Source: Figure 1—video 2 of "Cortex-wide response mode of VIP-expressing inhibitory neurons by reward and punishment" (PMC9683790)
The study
The authors record VIP interneurons, a sparse inhibitory cell type, in the cortex of awake, head-fixed mice doing an auditory go/no-go task. Licking after the go tone earns water; licking after the no-go tone (false alarm) triggers a mild 100 ms air puff to the eye.

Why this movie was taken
It is an example of one false alarm trial, showing behaviour and imaging together. Lower part: motion-corrected 3D acousto-optical two-photon imaging of 52 VIP interneurons, each small tile holding one cell body cut from the volume and rearranged into a grid, so neighbouring tiles are not necessarily neighbours in the brain. Green is GCaMP6f (virus in VIP-Cre mice), brighter when calcium rises. Upper part: pupil camera, speaker icon (flashes white at tone onset), red cloud icon (air puff onset) and running velocity (orange line with marker). Cortical area, frame interval, playback speed and scale are not given for this movie.

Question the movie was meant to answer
Do VIP interneurons change their calcium signal during the trial, which ones and when, and what do pupil and running do?

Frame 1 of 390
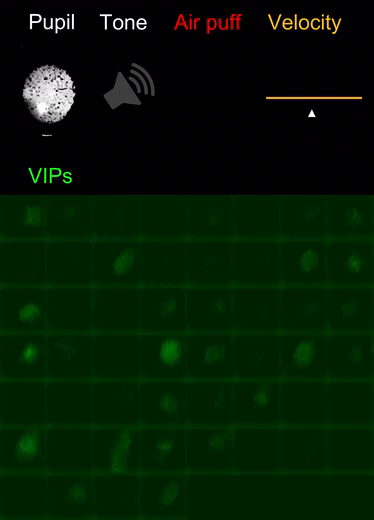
The VIP interneurons here are sparse inhibitory cells whose main cortical targets, known from other work, are other interneurons, especially somatostatin cells. When VIP cells fire, they can therefore release pyramidal neurons from inhibition. They receive long-range cortical input as well as cholinergic and other neuromodulatory input, which makes them candidates for reporting arousal, movement, reward and punishment. Spiking opens voltage-gated calcium channels, and GCaMP6f brightens as calcium enters the soma; it rises over tens to hundreds of milliseconds and decays more slowly, so it smooths the firing. The trial will test whether the no-go tone, the mistaken lick or the aversive puff recruits these cells, and whether a few respond or most do.

At this moment the mouse is between events: the tone icon is unlit, no puff is shown, and the flat velocity trace suggests it is standing still. The pupil, an indirect readout of arousal, gives a starting size for later comparison. Most VIP somata are faint or nearly invisible, consistent with low resting calcium, while perhaps a dozen stand out. Those brighter cells may be spontaneously active or may simply express more indicator; a single frame cannot separate these, so only changes within each cell will be informative.

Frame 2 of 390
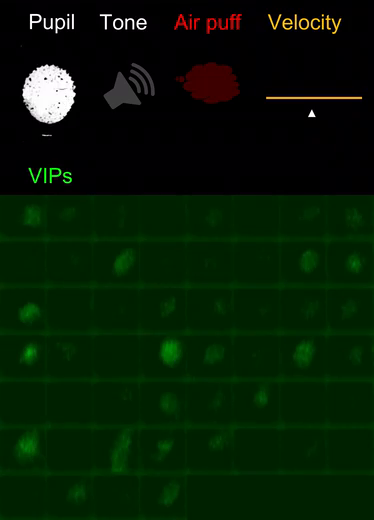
The mouse is still in its pre-tone baseline, with nothing that points to recruitment of particular VIP interneurons. The same somata stand out as before. They brighten a little in this one step, strong cells most and faint ones least, so the gain follows each cell's starting level. That is what a shared change of image level would give, and a single step of it is not evidence of a synchronous calcium rise. GCaMP6f would need spiking sustained or strong enough to lift individual cells away from the common trend.

The pupil keeps essentially the same diameter, so there is no sign of an arousal shift. Its interior is brighter, but that probably reflects infrared laser light leaving the eye or the display, since iris muscles change pupil size rather than its glow. The flat velocity trace still suggests a stationary animal. The dim air-puff cloud, appearing while the tone icon is also unlit, is most likely its idle state: punishment should come only after the no-go tone and a lick.

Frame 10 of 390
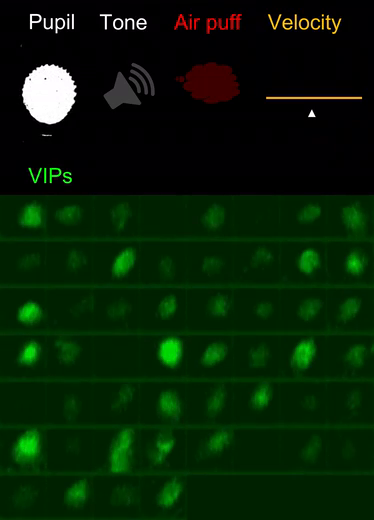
Nearly all visible VIP interneurons brighten together, before any tone or puff. The signal holds for the first few frames and then climbs steadily, pausing only where the picture itself repeats, and it is still rising at the end. Strong somata brighten markedly and many nearly invisible ones emerge, while a few stay dark.

If this is calcium, a shared input is driving spiking in much of the population at once. Cholinergic or long-range cortical drive could do this without a sensory cue, perhaps with anticipation or a small unmonitored movement. Neither running nor clear dilation accompanies it: velocity stays flat and the pupil outline barely changes.

The rise could also be made by the recording or display. All cells climb on one time course and the initially bright ones remain the brightest, as expected if excitation, display gain or a frame average were coming up to its full level. The pupil's glow follows a different course, nearly complete within about four frames, so it does not tie the cells' rise to laser power. Unchanged dark background argues against a simple added offset, but not against a change of scale. Decay at different rates in different cells would favour calcium; a lasting common plateau would favour a new imaging baseline.

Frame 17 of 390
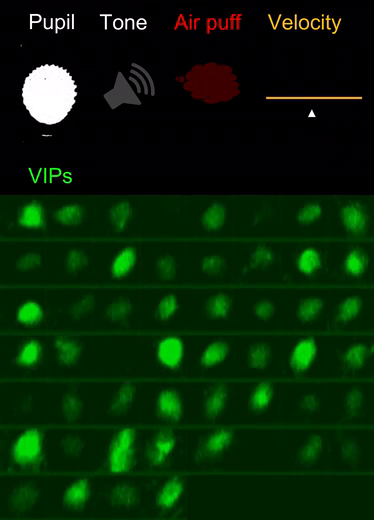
The VIP population keeps brightening together while the mouse stays still and no tone or puff has come. The rise is at least as fast as before, and in every visible cell it follows the same nearly straight ramp. Strong somata gain further, and several barely visible ones now have clear outlines, while a few stay dark. No cell decays or breaks from the common trend.

That uniformity argues strongly against a spike-driven calcium event. Even under shared cholinergic or cortical drive, VIP cells would be expected to differ in onset, size and decay. A straight ramp common to all cells is what a running average of frames gives while it fills, and such averaging is now the likeliest explanation; excitation coming up to power remains possible, although the pupil was almost uniformly bright well before the cells got this far. If frames are being averaged, later calcium rises will look slower and smoother than the firing behind them. Only a handful of somata are close to display saturation, so most cells can still report an increase.

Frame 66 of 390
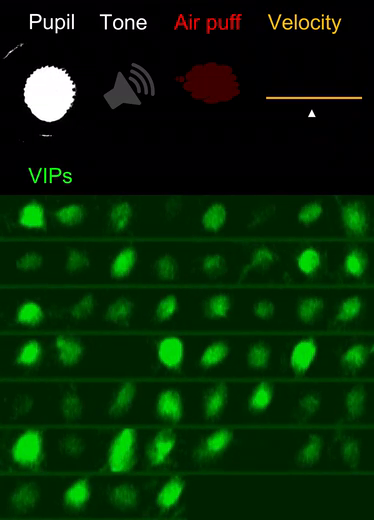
The VIP interneurons stop their common climb almost at once, and from there most creep upward slowly, each at its own pace. About two-thirds of the somata gain more than a tenth of their own signal over this stretch, a few much more, and none falls by that much. A few faint cells and a thin process beside one soma become easier to see. The abrupt end of the ramp in all cells together, with no decay after it, confirms that the early rise was made by the imaging or its averaging: a shared burst of spiking should have been followed by GCaMP6f decay at cell-specific rates. The slow creep may be low tonic firing or a gentle settling of the recording; with no event to tie it to, it serves as a drifting baseline for judging later responses.

The pupil narrows slightly and gradually, by roughly 6%, while velocity stays flat. That fits a quiet, waiting mouse, perhaps with slightly lower arousal, and gives no support to an arousal-driven rise in VIP activity. Neither tone nor puff has come.

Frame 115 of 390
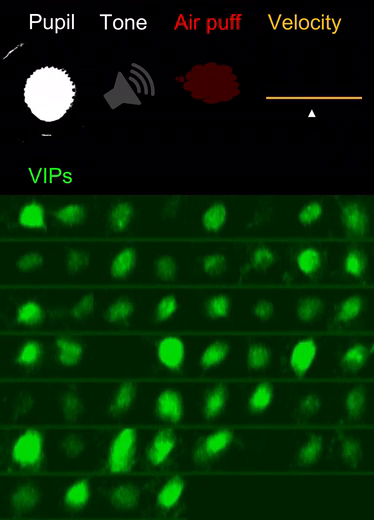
The VIP population stays near its pre-tone baseline, but its cells drift slowly and separately. Rather under half gain more than a tenth of their own signal, while three others lose 14-20%. The changes are gradual and in both directions, so they are not a shared response or a single gain change; slow shifts in low spontaneous firing could produce them, and so could slight focal drift or bleaching. No soma shows the steep rise of a strong spike burst. A handful of the brightest somata are near display saturation, so small changes in them could be hidden.

The fine process noted earlier fades in and out while its neighbouring soma creeps up slightly, so noise or slight focal drift explains it better than local calcium entry.

The mouse's velocity trace remains flat and its pupil almost constant, perhaps a trace smaller, with no tone or puff yet. This fits a still animal in a stable arousal state. VIP cells are often recruited by locomotion in other work (PMC6751373), so the lack of a common rise is unsurprising here. A tone- or puff-locked response should stand out as many cells steepening together.

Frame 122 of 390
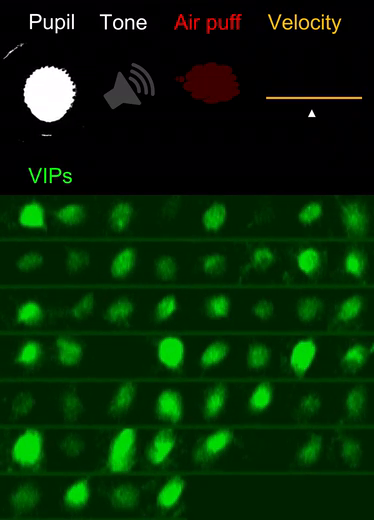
One faint VIP interneuron breaks away from the waiting population: over the last few frames before any tone its soma and the base of a process brighten steadily, from barely visible to well over half brighter again. The rest keep their levels. A calcium rise confined to one cell, with its neighbours flat, fits spontaneous firing or a private input better than any change in imaging. Since no cue has come, it cannot be a sound response, though it could be tied to expectation or an unmonitored small movement.

The mouse is still waiting, with velocity flat and neither tone nor puff delivered. Its pupil widens very slightly, by under 2%, so the earlier narrowing has at least stopped and arousal may be edging up.

For the other cells, expectation of the coming tone is not producing a shared calcium ramp large enough to see. Sparse spikes, or a change in the few near-saturated somata, could still go unnoticed.

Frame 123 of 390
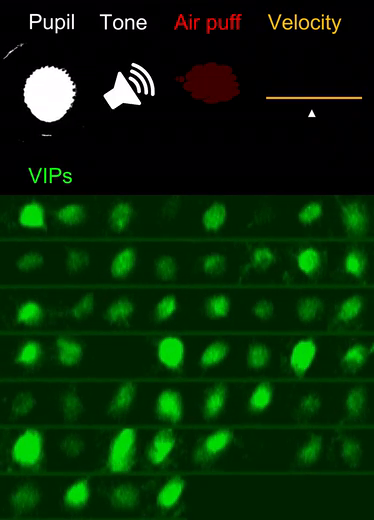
The tone begins in this frame, and because this is a false alarm trial it is the no-go tone. The sound has only just reached the mouse, and the VIP population has not yet visibly responded: the somata keep the level they held one frame earlier, within flicker, except for the faint cell that was already brightening and continues to. The pupil and the flat velocity trace are unchanged too.

An immediate response was not expected. In other work, sound-evoked spikes reach auditory cortex within tens of milliseconds, and somatic GCaMP6f needs tens more to brighten visibly, while pupil dilation through the iris muscles takes several hundred milliseconds. The lack of change here therefore says nothing about whether VIP cells are sound-responsive; it fixes the pre-stimulus reference. Since the air-puff icon is still idle, a rise that begins before it lights could reflect the tone, the decision or the lick, but not the punishment. Licking is not displayed, so those three will be hard to separate.

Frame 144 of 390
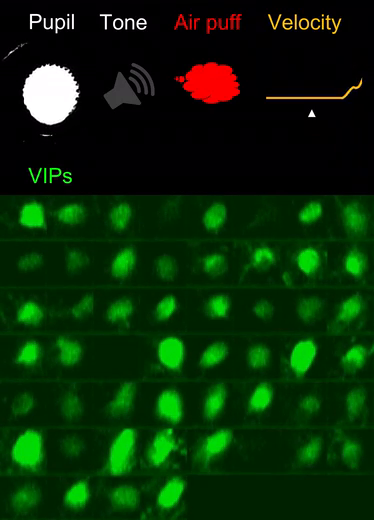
The no-go tone and the mistaken response to it recruit much of the VIP population, before any punishment. Soon after the tone icon lights, somata begin to brighten together, and by the end about 30 of the 51 visible cells have gained more than a tenth of their signal, several by a third to two-thirds. Three to ten cells did so in equally long waiting periods, so this is not the slow baseline drift. Sizes differ, and one bright soma and several saturated ones show no change, which favours calcium entry from spiking over a gain change. The faint cell that started early peaks and turns down again. Processes and specks beside some somata also become clearer, plausibly dendritic calcium, though tissue movement during licking could add to this.

The mouse's pupil widens by about 8%, mostly while the tone icon is lit, so arousal rises in parallel; noradrenergic and cholinergic drive could link the two. Tone, decision and lick cannot be separated here. The displayed signal is probably a trailing average of about 20 frames, so the true rise was steeper.

The puff icon has only just lit. Velocity rises at the leading edge of its trace but is still flat above the marker. If the marker is the present, running follows the puff, probably as a startle; if the edge is, running slightly precedes it.

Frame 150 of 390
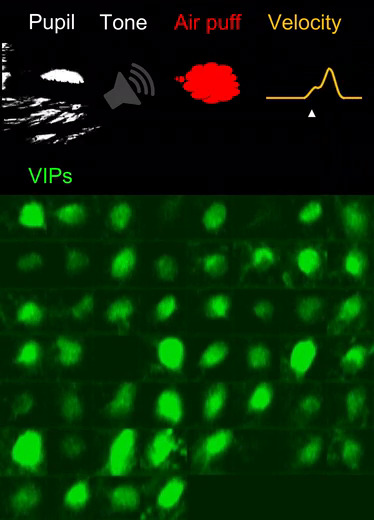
The air puff triggers a protective blink while the VIP interneurons go on gaining calcium. The eye first shifts slightly, then the pupil is covered from below until only a thin upper strip remains, and streaks that are probably lid or cheek fur appear beneath it. This fits the corneal reflex, a trigeminal-to-facial brainstem circuit that contracts orbicularis oculi and does not need cortex. Mice also retract the globe, which could explain the initial shift. The pupil is hidden rather than constricted, so it cannot report arousal for now.

The start of the velocity bump reaches the marker just as the eye closes. This favours the marker as the present, with movement a brief startle following the puff and the rest of the bump still to come.

About a third of the VIP somata brighten further, on average no faster than during the tone, and a typical cell is now nearly a fifth above its pre-tone level; the faint early cell keeps fading. Because the signal is smoothed and lags spiking, this gain may still be drive that began with the tone or lick. In other work, cholinergic basal forebrain neurons fire within tens of milliseconds of an air puff (PMC9830220), so aversive drive may already be adding to it, but it cannot yet be told apart.

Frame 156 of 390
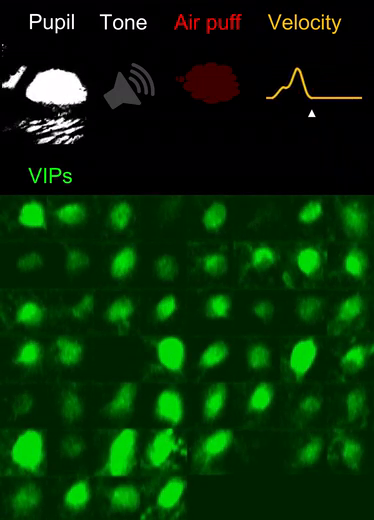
The mouse's reflexes to the puff have largely run their course, while VIP calcium keeps climbing. The lids close almost fully one frame into this interval, then uncover much of the pupil over the next three, as orbicularis oculi relaxes and the levator lifts the lid. Reopening then stalls: the pupil's lower edge stays flat, so probable lower-lid or cheek tissue still covers it. This guarding squint makes pupil size unreliable for judging arousal.

By the marker, velocity peaks as the eye reopens and returns to baseline by the end. This supports reading the movement as a brief startle rather than a sustained run.

About half of the VIP somata brighten in these few frames, and a typical cell is now nearly a quarter above its pre-tone level. Most are continuing the rise that began with the tone, so smoothed carry-over from that period still contributes. One bright soma is more telling: it ignored the tone and only now starts to climb, which fits fresh drive from the puff, the blink or the startle. The faint cell that led the trial keeps dimming on its own. Specks around several somata also look clearer, alongside the somatic rise, so calcium in processes is at least as likely as tissue movement.

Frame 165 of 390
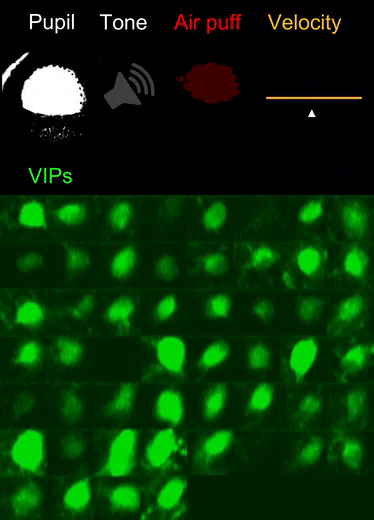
VIP recruitment accelerates after the puff while the mouse releases its guarding squint. About three-fifths of the somata brighten over this interval, 14 of the 51 by more than a tenth, and the population gains calcium faster than it did during the tone. The bright soma that had ignored the tone now rises by more than a quarter, and several intermediate cells climb just as steeply. That steepening, with some cells joining only now, points to added drive from the puff or its consequences rather than the tone response alone. Many other cells rise only a little, so the input is uneven. Processes beside several cells brighten with them.

Velocity stays at zero by the marker, so the startle is over and locomotion is not sustaining the rise.

Lid opening is uneven: the lower lid or cheek holds its place at first, then drops quickly as orbicularis oculi probably relaxes, and the fur-like streaks largely disappear. Opening then slows, leaving the pupil's lower edge flat and covered. Even so, the exposed part is already about a tenth wider than the whole pupil was before the puff, so the pupil has probably dilated behind the squint and arousal is still rising.

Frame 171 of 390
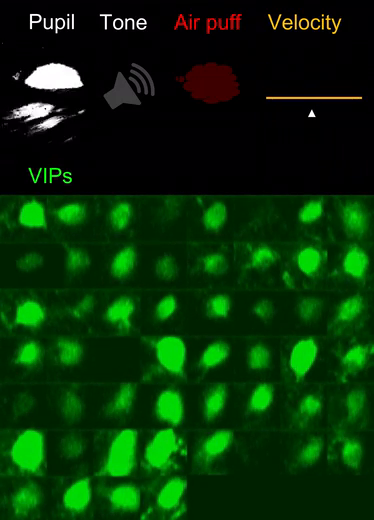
The mouse squeezes its eye partly shut a second time, with no new puff and no running, while the VIP population goes on gaining calcium. Closure starts slowly, then lower-lid or cheek tissue rises quickly over the pupil, and the fur-like streaks return and spread. The streaks begin to retreat at the end, yet the pupil remains a shallow cap, so the lids have not reopened. The visible pupil also jogs up and back, consistent with a small globe or face movement. This is probably renewed orbicularis oculi contraction, as a late blink or guarding after corneal irritation, although a lick or grimace could push the cheek up too. Pupil size cannot report arousal while so much is covered.

Nearly half of the VIP somata brighten further, continuing the post-puff rise at the same pace, and a typical cell now stands more than a third above its pre-tone level. One faint to intermediate soma that had risen only slowly starts to climb steeply, and a cell at the edge of the brightest group approaches display saturation. The rise was already under way before this closure, so the second squeeze did not start it; persistent arousal or corneal irritation could be feeding both. Cells that fail to rise include the already saturated ones, whose response cannot be seen.

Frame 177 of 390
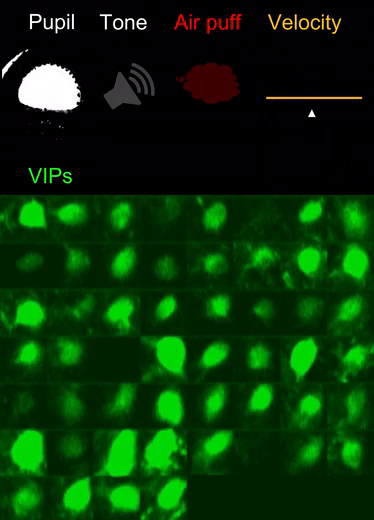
VIP calcium is still rising fast as the mouse completes a second full blink, with no new puff and no running, then largely releases its squint. The lids hold nearly still over the shallow pupil cap at first, close almost completely for a single frame, and by the next have already exposed more pupil than before. Opening continues more slowly as the fur-like streaks fade. A closure this complete and brief favours orbicularis oculi contraction over the lick or cheek push considered earlier; lingering corneal irritation or tear-film renewal probably drives it. The pupil's lower edge is still flattened, so its growing visible area here reflects lid opening.

About half of the VIP somata brighten in these few frames, a dozen by more than a tenth. The cell that had just begun its steep climb gains another half, and a typical soma is now about 40% above its pre-tone level. Recruitment is therefore broad: 44 of the 51 visible cells exceed their pre-tone level by more than a tenth, and most of the rest were already near saturation. The rise runs smoothly through closure and reopening, so lid position is not changing the imaging signal and no separate blink response stands out. Processes and the tissue around somata brighten too, which fits dendritic calcium in many VIP cells.

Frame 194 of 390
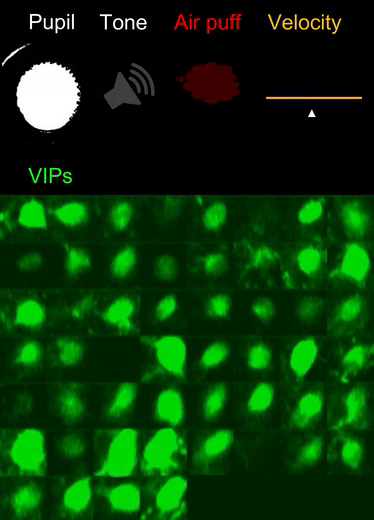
VIP recruitment approaches its peak while the mouse stands still, and different cells now take over the rise. Around a quarter of the somata gain more than a tenth, led by several intermediate cells that had responded weakly until now, while earlier responders level off and a few begin to dim. The population climbs at about half its previous pace. The staggered order favours cell-specific inputs or firing over a gain change or focal shift, either of which should move the cells together. Tissue around the somata also reaches nearly its brightest level, which fits calcium in dendrites as well as cell bodies.

This late wave comes well after the puff and the startle, so running does not explain it. Slow neuromodulatory drive, such as acetylcholine, or a prolonged cortical signal about the punishment is plausible, but corneal irritation, the second blink and licking cannot be separated from it.

The lid retreats quickly at first, then slowly, as orbicularis oculi relaxes. By the end the pupil is almost fully exposed and usable again as an arousal readout. Its width hardly changes over this interval, but it is about a quarter wider than just before the tone, so the dilation happened largely behind the lids and arousal is still high.

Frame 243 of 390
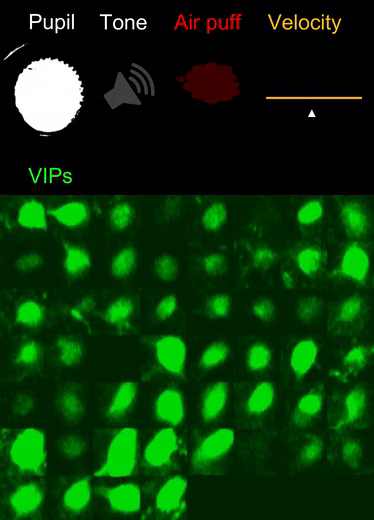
The VIP response passes its peak early in this interval and then breaks up, with the mouse standing still. Eight somata still gain more than a tenth, one of them by nearly half, while 14 dim by more than a tenth and one of those loses about half its signal. The rest stay nearly level, including many now at display saturation. Such different onsets and directions strengthen the case for cell-specific firing: some cells are ending their calcium transients, or receiving inhibition, while others are still driven or are only now recruited. Tissue around the somata loses signal with the dimming cells, so slight refocusing may contribute.

The pupil, now uncovered, dilates by about a tenth in width, mostly in the first two-thirds of the interval, then levels off and starts to shrink just before the end; part of its smaller gain in height may be the lid still clearing. This is true iris dilation, so arousal keeps rising after the puff without locomotion. It continues after the VIP population has crested, even though the smoothed calcium display should lag. Noradrenergic and cholinergic drive could underlie both dilation and the VIP gains, but the order and the mixed responses argue against the VIP signal simply tracking arousal.

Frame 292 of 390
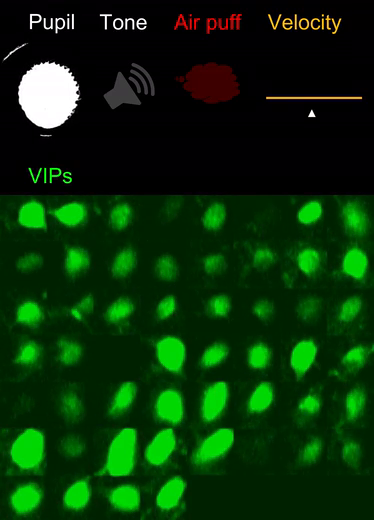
Calcium is now falling in many VIP interneurons while the mouse's arousal subsides. About a third of the somata dim by more than a tenth, gradually and at different rates; one faint cell almost disappears, and others lose their bright edges or neighbouring processes. One already bright soma still gains signal, and many hold level. This cell-specific decline fits reduced firing, with pumps and exchangers clearing calcium and GCaMP6f lagging behind. Processes fade along with the somata, as they should if both carried calcium; a slow focal shift remains possible, since it would also remove processes and shrink somata.

The pupil constricts by about a tenth, mostly early in the interval, and then nearly levels off. The lids stay open, so this is true iris constriction, probably from waning noradrenergic drive and recovering parasympathetic tone. VIP dimming continues after the pupil has nearly settled, so the two are related only loosely: indicator decay and display smoothing could explain the lag, but the cell still rising needs its own input. Velocity stays flat and no new stimulus arrives, so neither running nor a fresh cue explains the change.

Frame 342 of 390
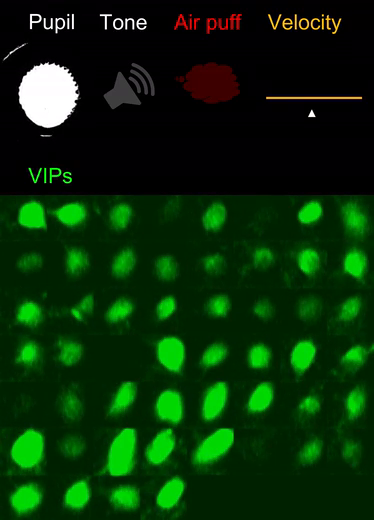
About a fifth of the VIP interneurons are still losing calcium by more than a tenth, while many others have nearly settled, so the response is running down. One bright soma dims gradually from its edges inward until it shows internal texture, a second strong cell comes off display saturation, and two more lose over a quarter of their signal. This fits reduced firing, with calcium extrusion and GCaMP6f decay finishing at different times in different cells. No cell shows a comparable rise. Some processes and specks also fade, so slight refocusing may contribute, though it would not readily explain why a few somata dim so much more than the rest. The brightest cells that remain saturated could hide a decline.

The mouse's pupil stays almost constant, at most a trace smaller, and velocity remains flat with no new stimulus. Arousal has therefore nearly steadied while these cells continue to fall. Their dimming probably reflects the tail of their own responses, or withdrawal of local input, more than an ongoing arousal change.

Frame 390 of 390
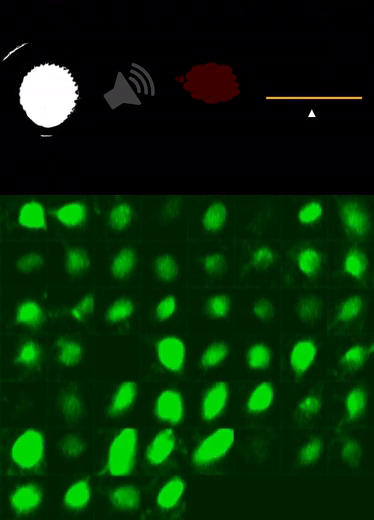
Most VIP interneurons are near a steady level, but a few are still decaying. The bright soma that had begun to show internal texture loses another quarter of its signal before levelling off, four or five others fall by a tenth or more, and one faint cell rises slightly. Calcium entry and extrusion look balanced in the majority, while the slowest cells are still shedding calcium or firing less. A typical soma remains about a fifth above its pre-tone level, partly from slow baseline drift, so recovery is incomplete. The mouse stands still, no new stimulus arrives, and its pupil is at most 2–3% narrower, so arousal is stable or drifting gently down.

Over the trial, the VIP response was broad but uneven. It began after the tone and before the puff, steepened after the puff through the blinks, crested shortly after the eye reopened, and decayed at different rates in different cells. That fits tone- or lick-related drive followed by stronger neuromodulatory or cortical drive linked to punishment, but one trial cannot separate punishment from eye irritation, licking or arousal. Smoothing of the displayed signal blurs onsets, and saturation hides the brightest cells; unsmoothed fluorescence traces for each cell, averaged across trials, would test the sequence.

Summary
VIP interneurons mainly inhibit other interneurons, so their firing can disinhibit pyramidal cells; GCaMP6f reports that firing slowly. The common brightening in frames 1–18 is a near-straight ramp shared by all cells, best explained by a running average of about 20 frames filling up, not by calcium. Until 122 the cells only drifted slowly, the mouse was still and the pupil nearly steady; one faint cell began a rise of its own a few frames before the tone.

The no-go tone began at frame 123. By 144, before any puff effect, about 30 of 51 visible somata had gained more than a tenth of their signal and the pupil had widened by about 8%. The puff icon lit at 144. The eye closed by 150–151, a brief startle movement ended by 156, and a second blink came in 171–177. VIP calcium rose through all of this, fastest between about 156 and 177, and crested near 207. Cells then diverged and decayed at different rates, incompletely by 390. The pupil peaked near 235, then partly constricted, ending about 15% wider than at 115.

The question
Largely answered for this trial. VIP interneurons change their calcium signal broadly: by 177–194, 44 of 51 visible somata exceed their pre-tone level by more than a tenth, with a median rise of about 40% on the display, and most of the others were already near saturation. The rise starts after the tone and before the puff (123–144), so tone, decision, lick or arousal contributes; it steepens after the puff, and some cells join only then. The pupil begins widening before the puff, is about 25% wider at 194 than at 115, peaks near 235 at roughly 35–40% wider, and stays enlarged at 390. Running is one brief bump just after the puff, so sustained locomotion does not explain the calcium. Punishment, licking, blinking and arousal remain confounded. Display smoothing, saturation, unknown timing and a single trial prevent firm latencies or amplitudes.

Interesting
1. Cells join in stages. Many rise from the tone onward, but one bright soma stays flat through the tone and climbs only from about 155, and others only from about 165–190. Tone- or lick-related and punishment-related inputs may reach different VIP cells. Fairly sure of the order, unsure of its cause. Test: unsmoothed traces aligned to tone, lick and puff across hit, false alarm and correct rejection trials.

2. Cells also differ in how long they stay active. Some fall by half before 243, others decay slowly to the end, and one intermediate soma makes a second rise between about 215 and 260. Processes and tissue around the somata brighten and fade with the population, which could be dendritic calcium, though slight tissue movement is not excluded. Test: subtype identification (for example, calretinin or cholecystokinin) and a calcium-insensitive red marker.

3. VIP activity does not simply follow the pupil. The pupil keeps dilating until about 235, after the population has crested near 207. Moderate confidence from one trial. Test: compare the two over spontaneous dilations without a puff. A second, nearly complete blink at 174 without another puff also suggests lasting irritation or defence, and it produced no separate VIP step.

